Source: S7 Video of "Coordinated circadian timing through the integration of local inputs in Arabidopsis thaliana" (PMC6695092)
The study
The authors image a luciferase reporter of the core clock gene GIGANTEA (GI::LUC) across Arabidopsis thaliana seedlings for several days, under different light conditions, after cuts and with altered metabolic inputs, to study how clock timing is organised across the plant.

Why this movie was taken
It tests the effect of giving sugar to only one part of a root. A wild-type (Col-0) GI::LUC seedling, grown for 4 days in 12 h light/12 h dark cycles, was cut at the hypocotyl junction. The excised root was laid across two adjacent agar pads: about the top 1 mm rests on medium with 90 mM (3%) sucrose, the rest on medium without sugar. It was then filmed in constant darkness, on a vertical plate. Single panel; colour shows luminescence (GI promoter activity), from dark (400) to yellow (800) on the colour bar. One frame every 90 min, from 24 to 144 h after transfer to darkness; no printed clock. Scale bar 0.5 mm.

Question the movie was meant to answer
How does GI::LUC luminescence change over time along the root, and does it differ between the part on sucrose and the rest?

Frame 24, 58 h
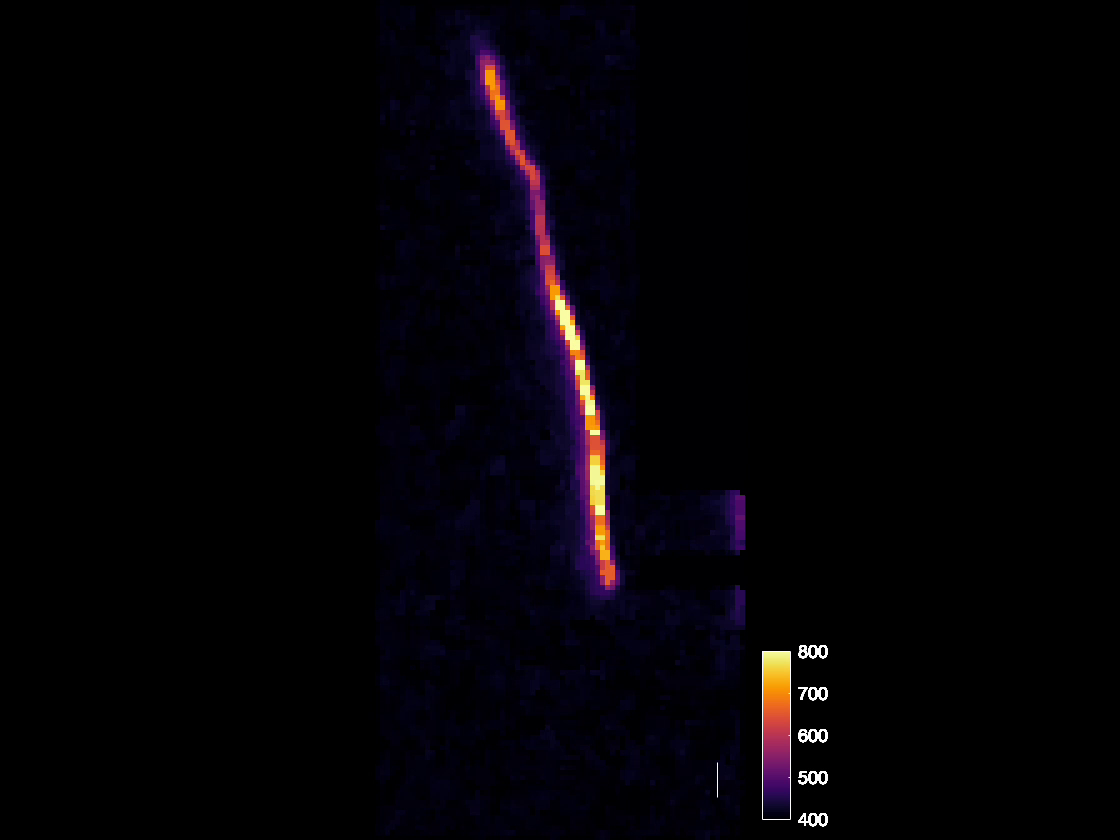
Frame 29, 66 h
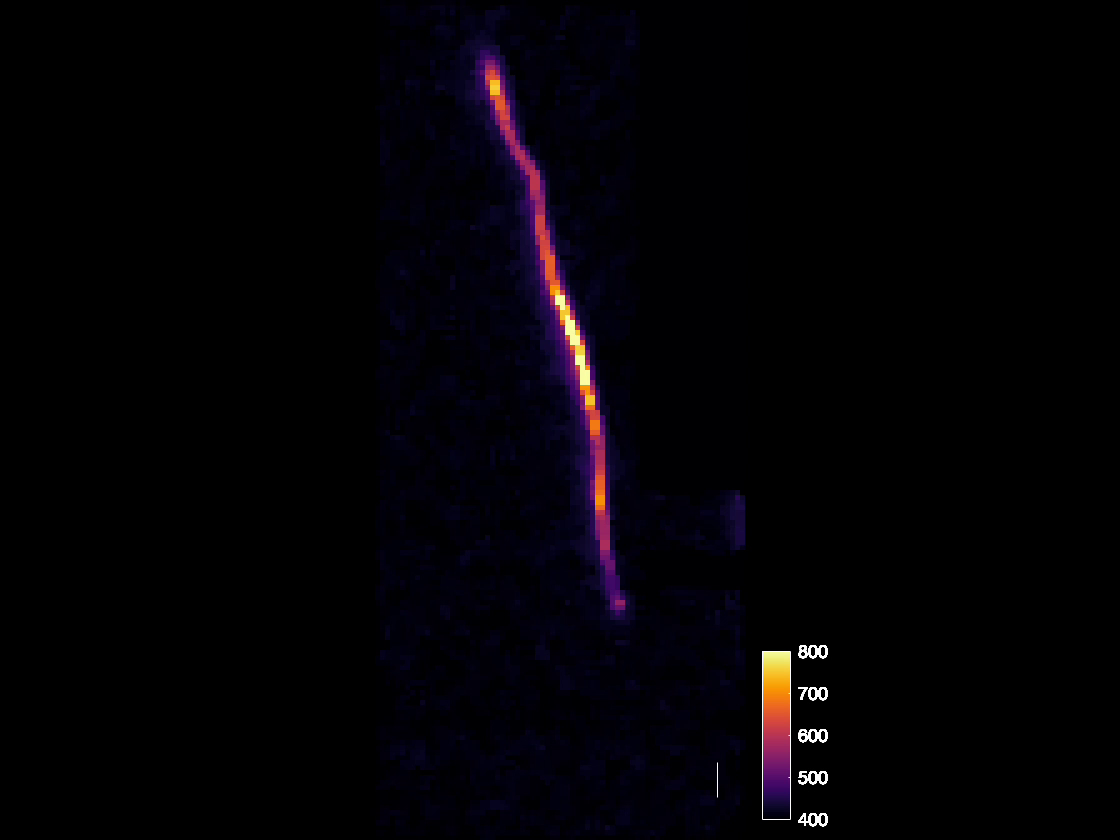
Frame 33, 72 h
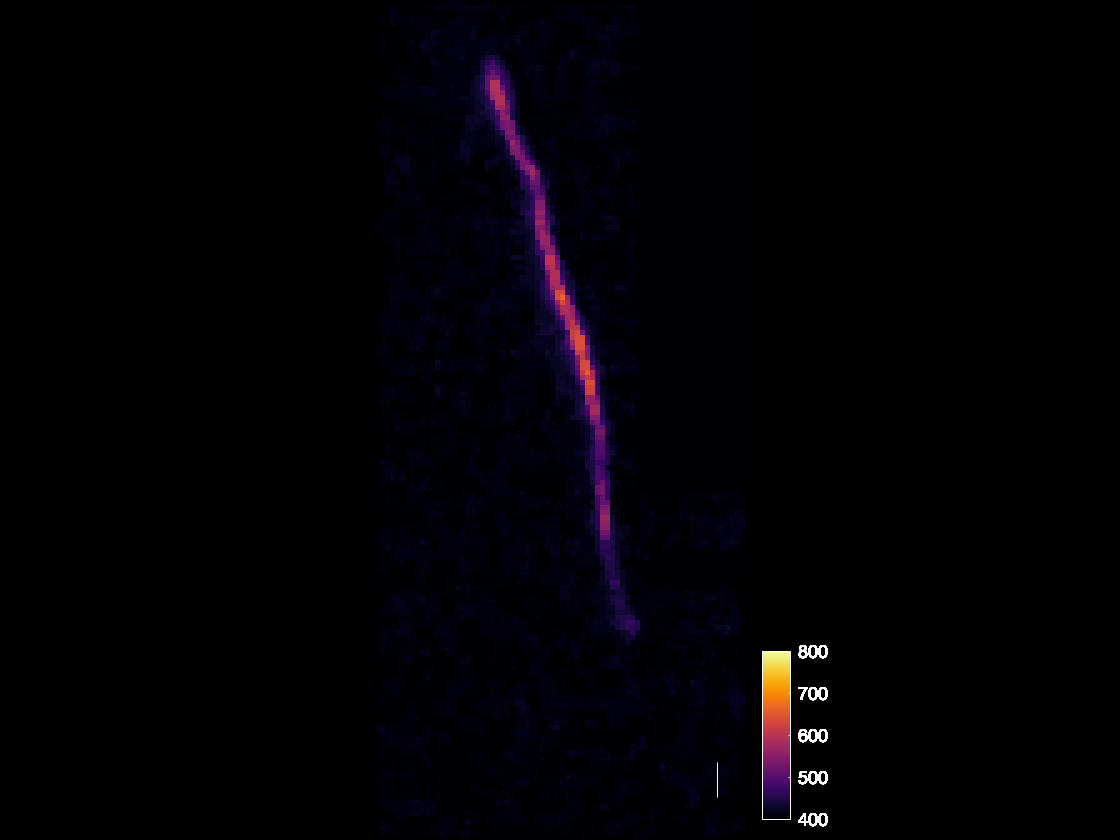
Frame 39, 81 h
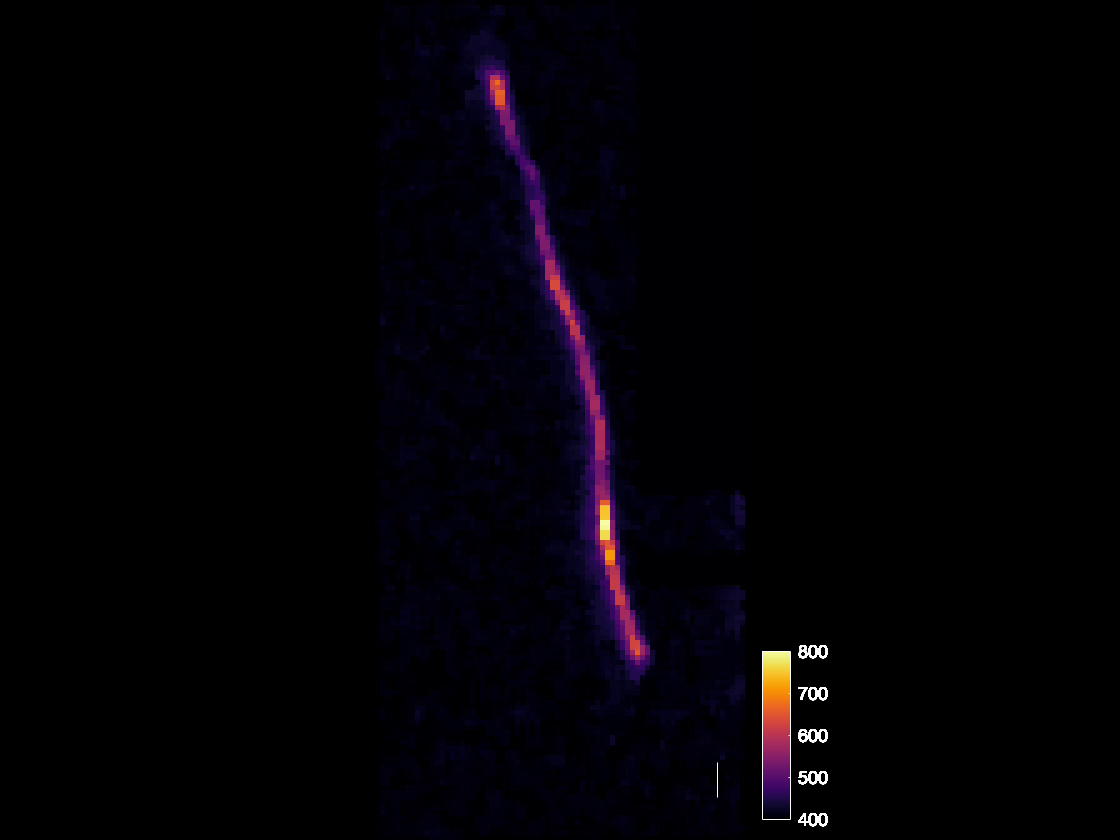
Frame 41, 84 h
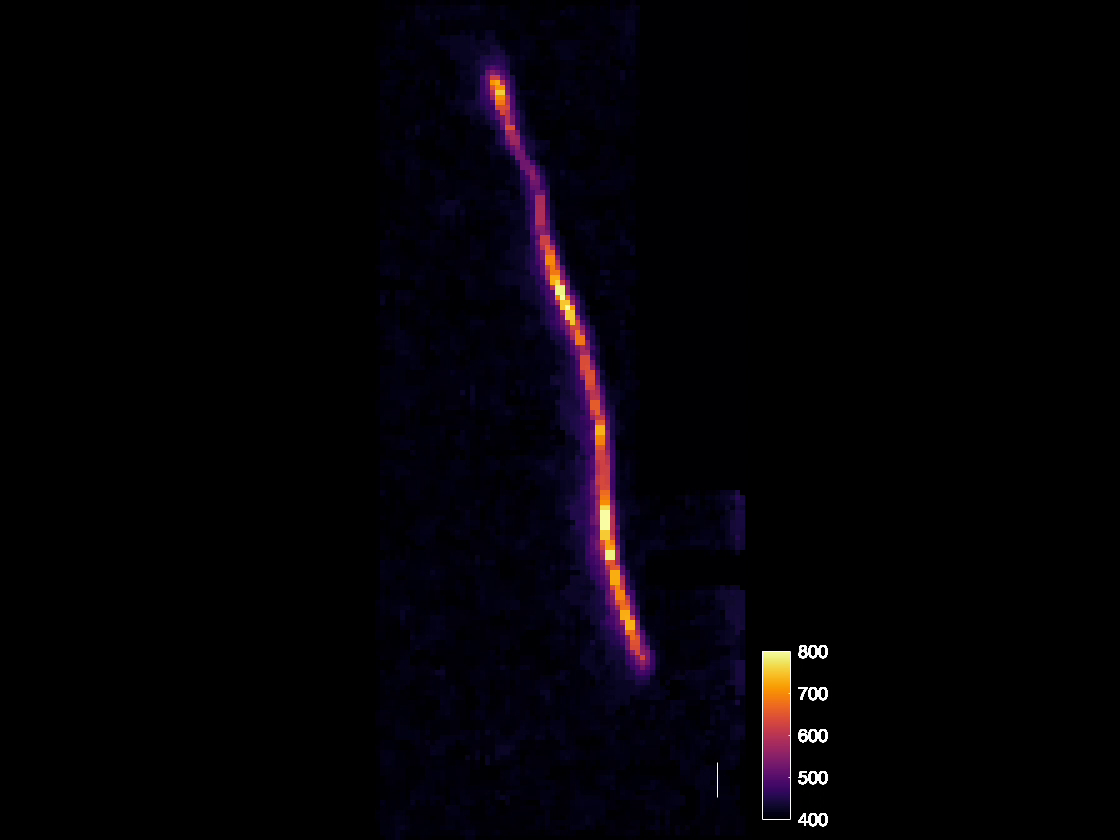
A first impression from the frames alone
The same cells seem to slow their clock as the tip leaves them behind. Followed at a fixed place on the agar, this tissue crests at roughly 58-62 h, 84-86 h and 113-115 h, and is still bright or rising at 141-144 h. The moving tip crests near 58, 85, 107 and 130 h. The tissue is thus almost in step with the tip for two cycles, then about 7 h and at least 11 h late. My inference is that cells keep the faster tip rhythm while young and lengthen their period as they mature or as sugar supply falls. If so, the shootward wave reflects cell age, and period estimates that follow the tip cannot be compared directly with estimates from fixed tissue, because the tip region holds different cells each day.

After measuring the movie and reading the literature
Root clocks slow as the tip grows away
In one cut Arabidopsis root growing in darkness, newly made tissue first keeps nearly the fast daily rhythm of the tip (about 22-26 h between crests), then slows to about 27-29 h once the tip has grown past it, so it falls further behind the tip each day; why it slows is untested.

First, what is missing. No movie tracks cells or removes the tip partway, so the cause cannot be tested, and the strong effect comes from one root. Among five other movies only S4 points the same way, noisily; S5 and S1 show no selective slowing near the tip.

The timing itself is real. In a kymograph fixed to the agar, tissue 6.5-7 mm from the cut crests at 59.7, 84.3 and 113.5 h and is still high at the end, while the tip crests at 58.4, 84.6, 107.7 and 130.1 h. The lag grows from about none to 6 h and then at least 12 h. Part of this is the tip itself, whose interval falls to 22-23 h.

The tissue also slows. All 10 strips that first crested 0.3-1.2 mm behind the tip, in three successive cohorts, had a longer second interval, by 3.9 h on average; tissue further back gained about none. Troughs lengthen at 8 of 9 positions, but by only about 1.7 h. At the same clock hour, settled tissue runs near 27-28 h and new tissue at 22-25 h. This looks like passage from a fast zone to a slow one, not steady ageing.

Distance from the tip is not the whole rule. At equal distance, intervals are longer later in the movie. Growth slows, so that tissue is also older; but time in darkness fits too, since S5 and S8 lengthen by 2-3 h in tissue that goes nowhere. Roots that hardly grow, S8 and the tipless S3, still slow by 1.1 and 1.8 h near the end, so some slowing needs no growth.

Cells may lengthen their own period as they mature, or be released from local coupling to a fast tip; both fit. At its first crest this site was 0.4-1.0 mm from the tip, where cells may still have been moving.

The paper reports the faster tip, the wave up from it and coupling, includes growth in its model and plots the geometry in Fig 7G. Its root region is fixed and its tip region moves, so the reader's caution about comparing their periods is fair. Of the papers opened, Gould 2018 is nearest outside the source and does not, in the passages read, follow left-behind tissue. Fukuda 2012 could not be opened. What is left as new is modest: one growing root in which fixed tissue was followed through the change.

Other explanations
1) Coupling only: cells have a long intrinsic period and are held fast by the tip until it leaves. About 45% as the cause; fits equally well and cannot be separated here. For: S3, with no tip, has no fast end (28-31 h up to the cut); but S3 is in constant light with its shoot attached. 2) Slowing with time in darkness or sugar loss: about 15% as main cause, likely a 1-2 h contribution. For: S8 far from its tip goes 25.2 to 28.9 h and S5 mature root 27.5 to about 30 h with no such movement; late intervals in S7 are longer at equal distance. Against as main cause: mature S7 tissue at 3.5 mm stays 28.0, 27.7, 27.5 h. 3) Different cells at a fixed place: about 15%. Possible at the first crest; but at 6.6 mm the change from 24.2 to 29.5 h runs from 1.0 to 2.9 mm behind the tip, mostly past the elongation zone (established knowledge, not measured here). 4) Tip speeding up or resetting: the tip interval falls to 22-23 h after 85 h, so part of the growing lag is the tip running faster, not only the tissue slowing. Contributes, does not replace. 5) Peak-shape distortion by damping: may inflate the size, since troughs show a smaller gain (1.7 against 3.9 h), but not the direction.

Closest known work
Nearest opened: the source, PMC6695092 (passages). Same: fast tip, slower mid-root, local coupling, a growing model, and the pattern plotted in Fig 7G. Left as new: following fixed tissue through the change, in one root. PMC5988422 (Gould 2018, opened in passages): single-cell fast root tip, wave up the root, coupling, filmed under slow growth; no account found of cells slowing after the tip leaves; it cites Fukuda et al. 2012 for root stripes and tip phase resetting, which I could not open and which may be the closest precedent. PMC4861015 (opened in passages): period changes with leaf age, but older leaves run about 1 h shorter. PMC9516738 (review, opened in passages): repeats the fast tip.

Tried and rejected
Clock time alone (R2 0.04) and agar position alone (R2 0.14) as predictors of interval. Splicing, saturation and sliding as artefacts. Damped peak shape as the whole cause (troughs). A steady slowing with age: mature S7 tissue levels off near 28 h. A pure distance rule: rejected, because intervals at equal distance lengthen later. My earlier count of S5 as a repeat: withdrawn, because its mature tissue slows as much as its near-tip tissue. Automatic tip detection failed in a few dim frames and was filtered. Literature searches for period change on leaving the meristem found none.

